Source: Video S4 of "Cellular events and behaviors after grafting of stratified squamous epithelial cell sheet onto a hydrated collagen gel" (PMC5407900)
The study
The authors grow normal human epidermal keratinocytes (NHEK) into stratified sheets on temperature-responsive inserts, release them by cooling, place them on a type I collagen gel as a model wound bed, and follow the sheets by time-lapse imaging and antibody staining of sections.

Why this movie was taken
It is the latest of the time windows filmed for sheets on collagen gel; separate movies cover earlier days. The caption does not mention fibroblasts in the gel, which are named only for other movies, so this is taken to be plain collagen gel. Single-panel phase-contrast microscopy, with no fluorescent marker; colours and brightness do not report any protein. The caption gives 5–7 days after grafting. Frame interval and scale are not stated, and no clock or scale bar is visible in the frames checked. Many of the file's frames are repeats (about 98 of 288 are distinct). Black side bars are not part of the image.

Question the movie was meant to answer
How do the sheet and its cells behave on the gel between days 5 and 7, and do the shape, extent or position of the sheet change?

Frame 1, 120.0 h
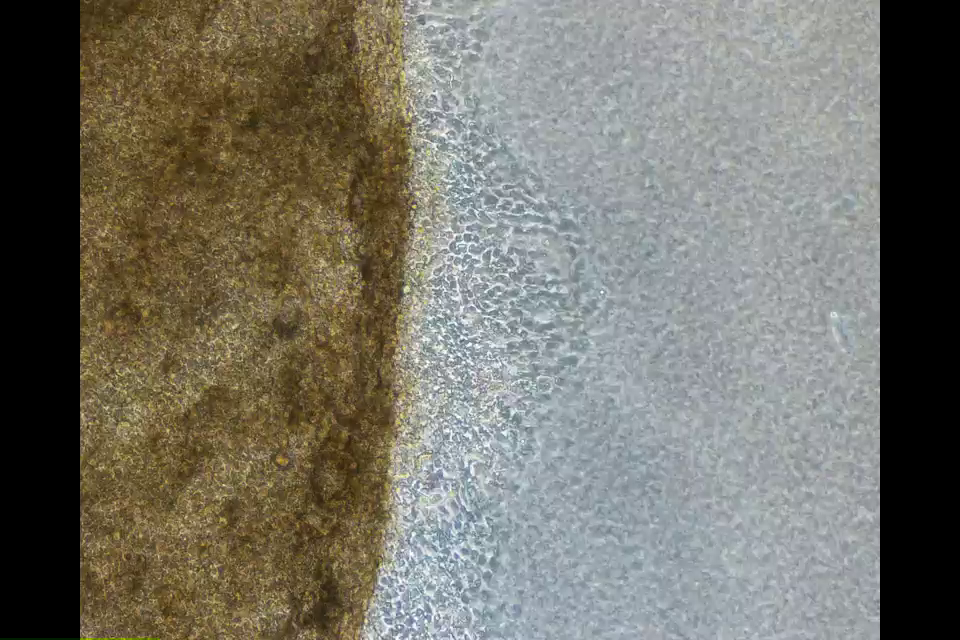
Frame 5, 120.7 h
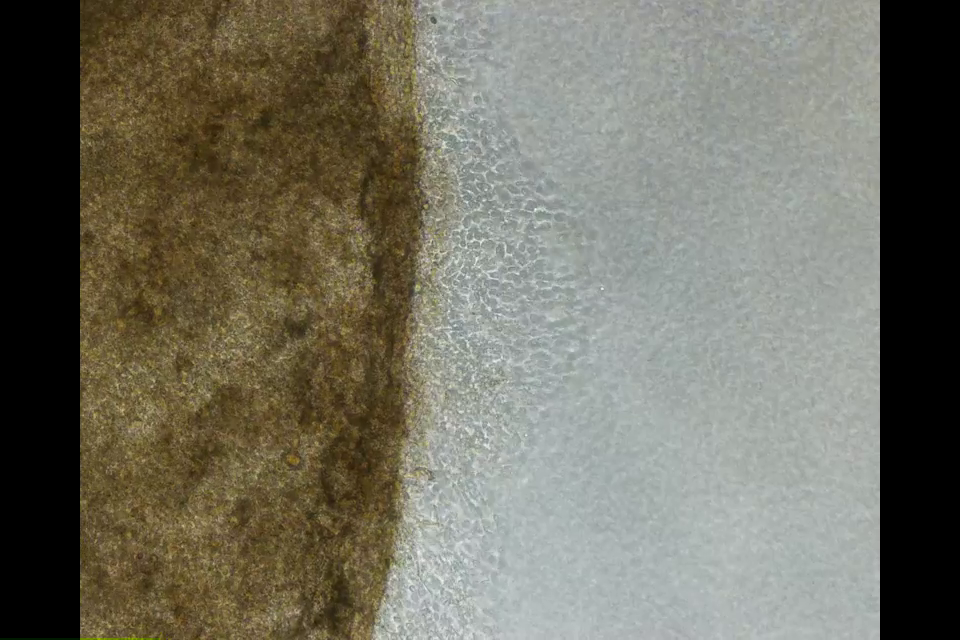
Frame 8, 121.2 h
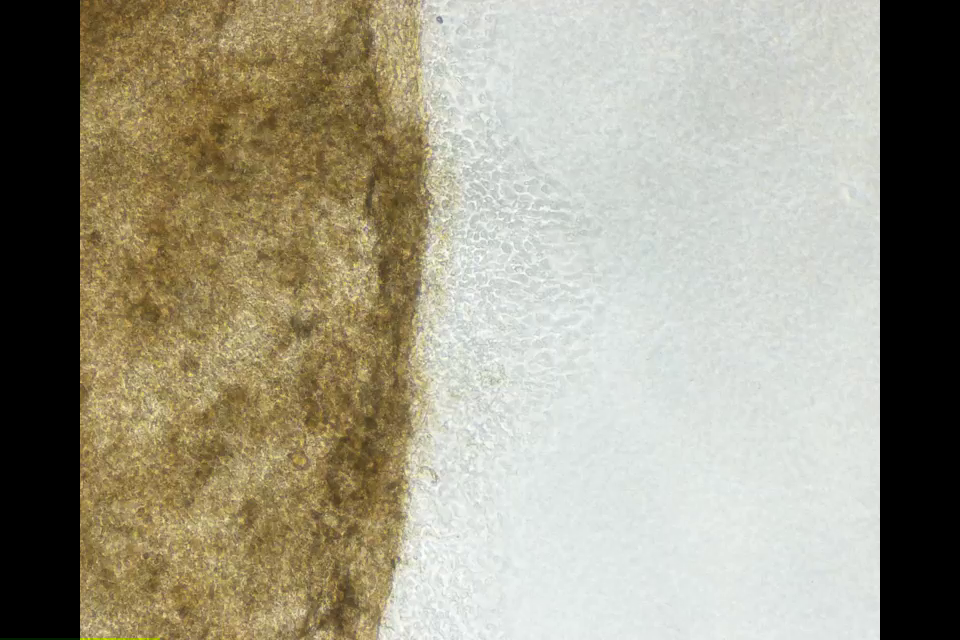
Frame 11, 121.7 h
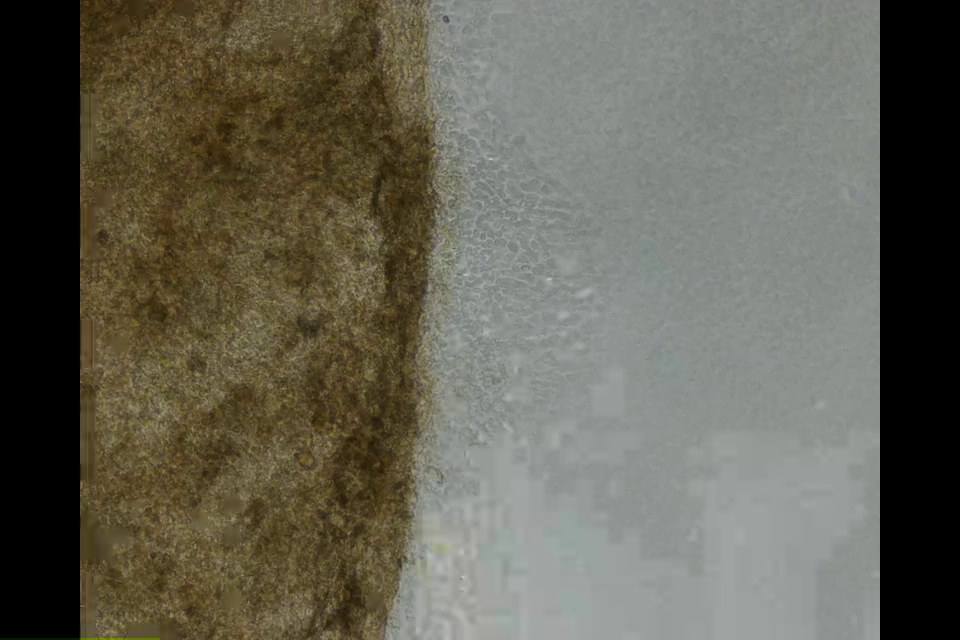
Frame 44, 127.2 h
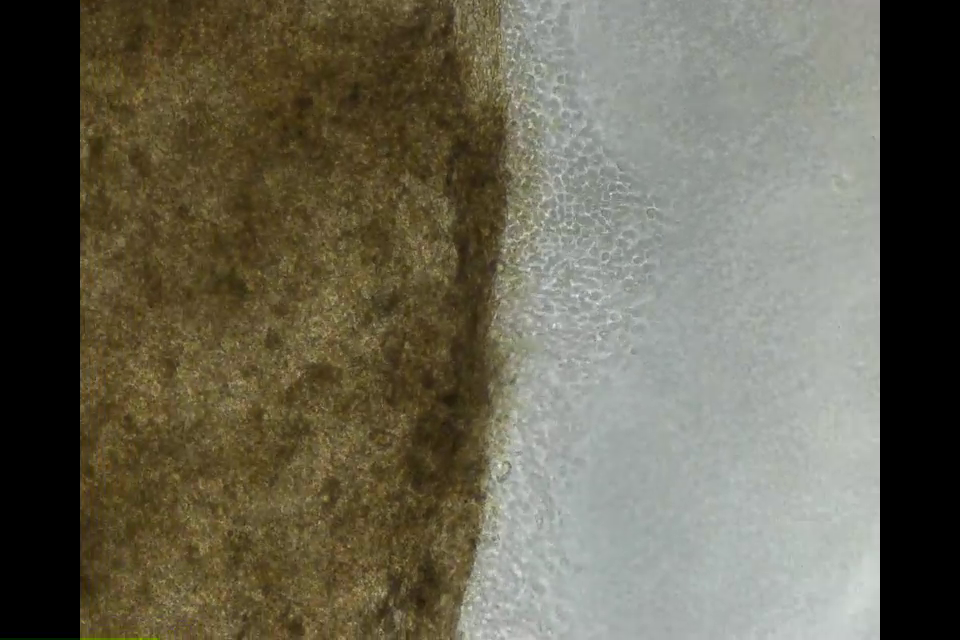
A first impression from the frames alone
The whole stratified sheet travels with its apron over nearly stationary gel at a very even outward speed. Frames show the rim, marks deep in the sheet and, from about 127 h, the tongue front gaining similar ground toward bare gel, with the rim advancing at almost the same rate from 120 h until it nears the field edge. The gel texture barely moves outward. In the usual picture of re-epithelialization (established knowledge), basal cells crawl out from a stratified source that largely stays put. Here the many-layered tissue is itself the moving body, and the apron is neither drawn out nor overrun overall. Inference: basal cells throughout the sheet may be motile, or the whole graft may be pushed or expanding from beyond the field. So steady a rate suggests a balance of drive and substrate friction rather than bursts of leader activity.

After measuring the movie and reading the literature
Thick skin-cell graft edge slides as one
In one movie of one graft, five to seven days after grafting, the thick human skin-cell sheet in view and its thin front edge slid together over an almost still collagen gel, moving as one body rather than spreading out.

First, what could not be tested. The opposite margin, the separate cell layers and the gel beneath the sheet are not visible, and nothing was perturbed. The cause of the motion is therefore inferred, from one movie of one graft.

A grafted skin-cell sheet could cover a wound in two ways: cells may crawl out from a graft that stays put, or the graft may travel. Here the part in view travels. I tracked a grid of patches across the non-repeated frames. In steps 22-33, 62 of 72 positions, spanning the many-layered interior, rim and thin apron, moved 7.0-7.9 px per step toward bare gel; nine on gel ahead moved -0.4 to +0.2. Rim and lower front both gained 6.9 px per step, so the apron was neither drawn out nor overrun there.

Several measurements narrow the claim. Frames before 121.7 h are too degraded to show evenness. Only the outward component is steady (CV 1.5% over steps 20-34, but 8.3% after step 60); upward motion nearly doubled, so speed rose and the path curved. Some shear is present. Two of four front rows could not be tracked.

The tissue was not expanding. A graft of roughly 5 mm radius spreading uniformly would show about +0.004 per step; measured dvx/dx was -0.0012 to +0.0009. Motion also pointed away from the rim's outward normal. Video S6 does show stretching, so the test can detect it.

Stage drift would move the gel. In S6 embedded fibroblasts stay still while the sheet passes at 9 px per step. Outward motion appears in two of four other raw movies. The two day 0-2 movies retract, and S2, on the same gel type, loses coherence (alignment 0.99 to 0.65), so lasting unison on plain gel is seen once.

The best reading is traction by basal cells spread beneath the sheet, carrying upper layers. Passive sliding and dragging by leader cells remain possible, and the drive-friction balance is untested.

The paper goes part way. It says the entire sheet migrates collectively, back and forth, for S2 and S3, and plots PIV for S2. For S4 it says only that shrinkage was not observed. Its scheme has upper layers pulling inward, whereas here every trackable mark moves together. Coherent keratinocyte motion over millimetres is known, and joint multilayer migration is a recognised model. A 2003 paper titled for 'unified sliding' could not be opened. This is a measured new case of a known kind.

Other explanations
1. Uniform radial expansion of the graft: predicts dvx/dx near v/R, about +0.004 per step for R about 5 mm (my estimate from Fig 6A); measured -0.0012 to +0.0009. Not the main motion; about 7%. S6 shows clear stretching (6.4 px/step inside to about 9 at right), so the test can see it. 2. Leader cells dragging a passive sheet: predicts a faster front and stretched tissue behind; not seen, but a stiff sheet would hide stretch; about 12%. 3. Passive sliding from tilt or flow: not excluded without the opposite margin; attachment resistant to shaking argues against; about 15%. 4. Stage drift or gel carrying the sheet: bare gel and a C-shaped mark hold x position as the front nears; in S6 fibroblasts embedded in the gel stay still while the sheet moves 9 px/step, but that is another gel. Gel beneath the S4 sheet is not measured; about 3%. Remainder: unlisted causes.

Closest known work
Nearest opened: PMC5407900 (source) names whole-sheet collective migration and plots PIV for days 2-4. Left as new: only the numbers for S4 (interior, rim and apron in step, near-zero divergence, steady outward component) in one movie. PMC6131553 (passages opened): HaCaT sheets move coherently over several millimetres without wound edges, average peak 37 um/h; differs as serum-stimulated confluent two-dimensional sheets and a transient burst. PMC7723264 (passages opened): describes the model of collectively migrating multilayers; its mouse scratch wounds show suprabasal cells staying put. Not opened: Zhao et al. 2003 FASEB J, 'Direct visualization of a stratified epithelium reveals that wounds heal by unified sliding of cell sheets' (title only, cited; search 37 did not return it), which may already hold the main point; PMC4556056 (abstract opening only), collective migration of stratified TE-10 cells.

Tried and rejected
Gradient-based rim finding fails after about frame 190 when the rim leaves; those values were discarded. Small-patch front tracking failed in two of four rows. Early degraded frames were not used for the speed claim. Exposure flashes near frames 107 and 272 did not disturb tracking; repeated frames were skipped. Uniform expansion, stage drift and gel carriage were tested and disfavoured; passive sliding could not be tested. The idea that the paper missed whole-sheet motion was rejected: it states it for S2. Claims of evenness from 120 h and of a strictly non-deforming body were dropped. Searches for Safferling 2013, 'running spheroids' and Zhao 2003 did not return those papers.

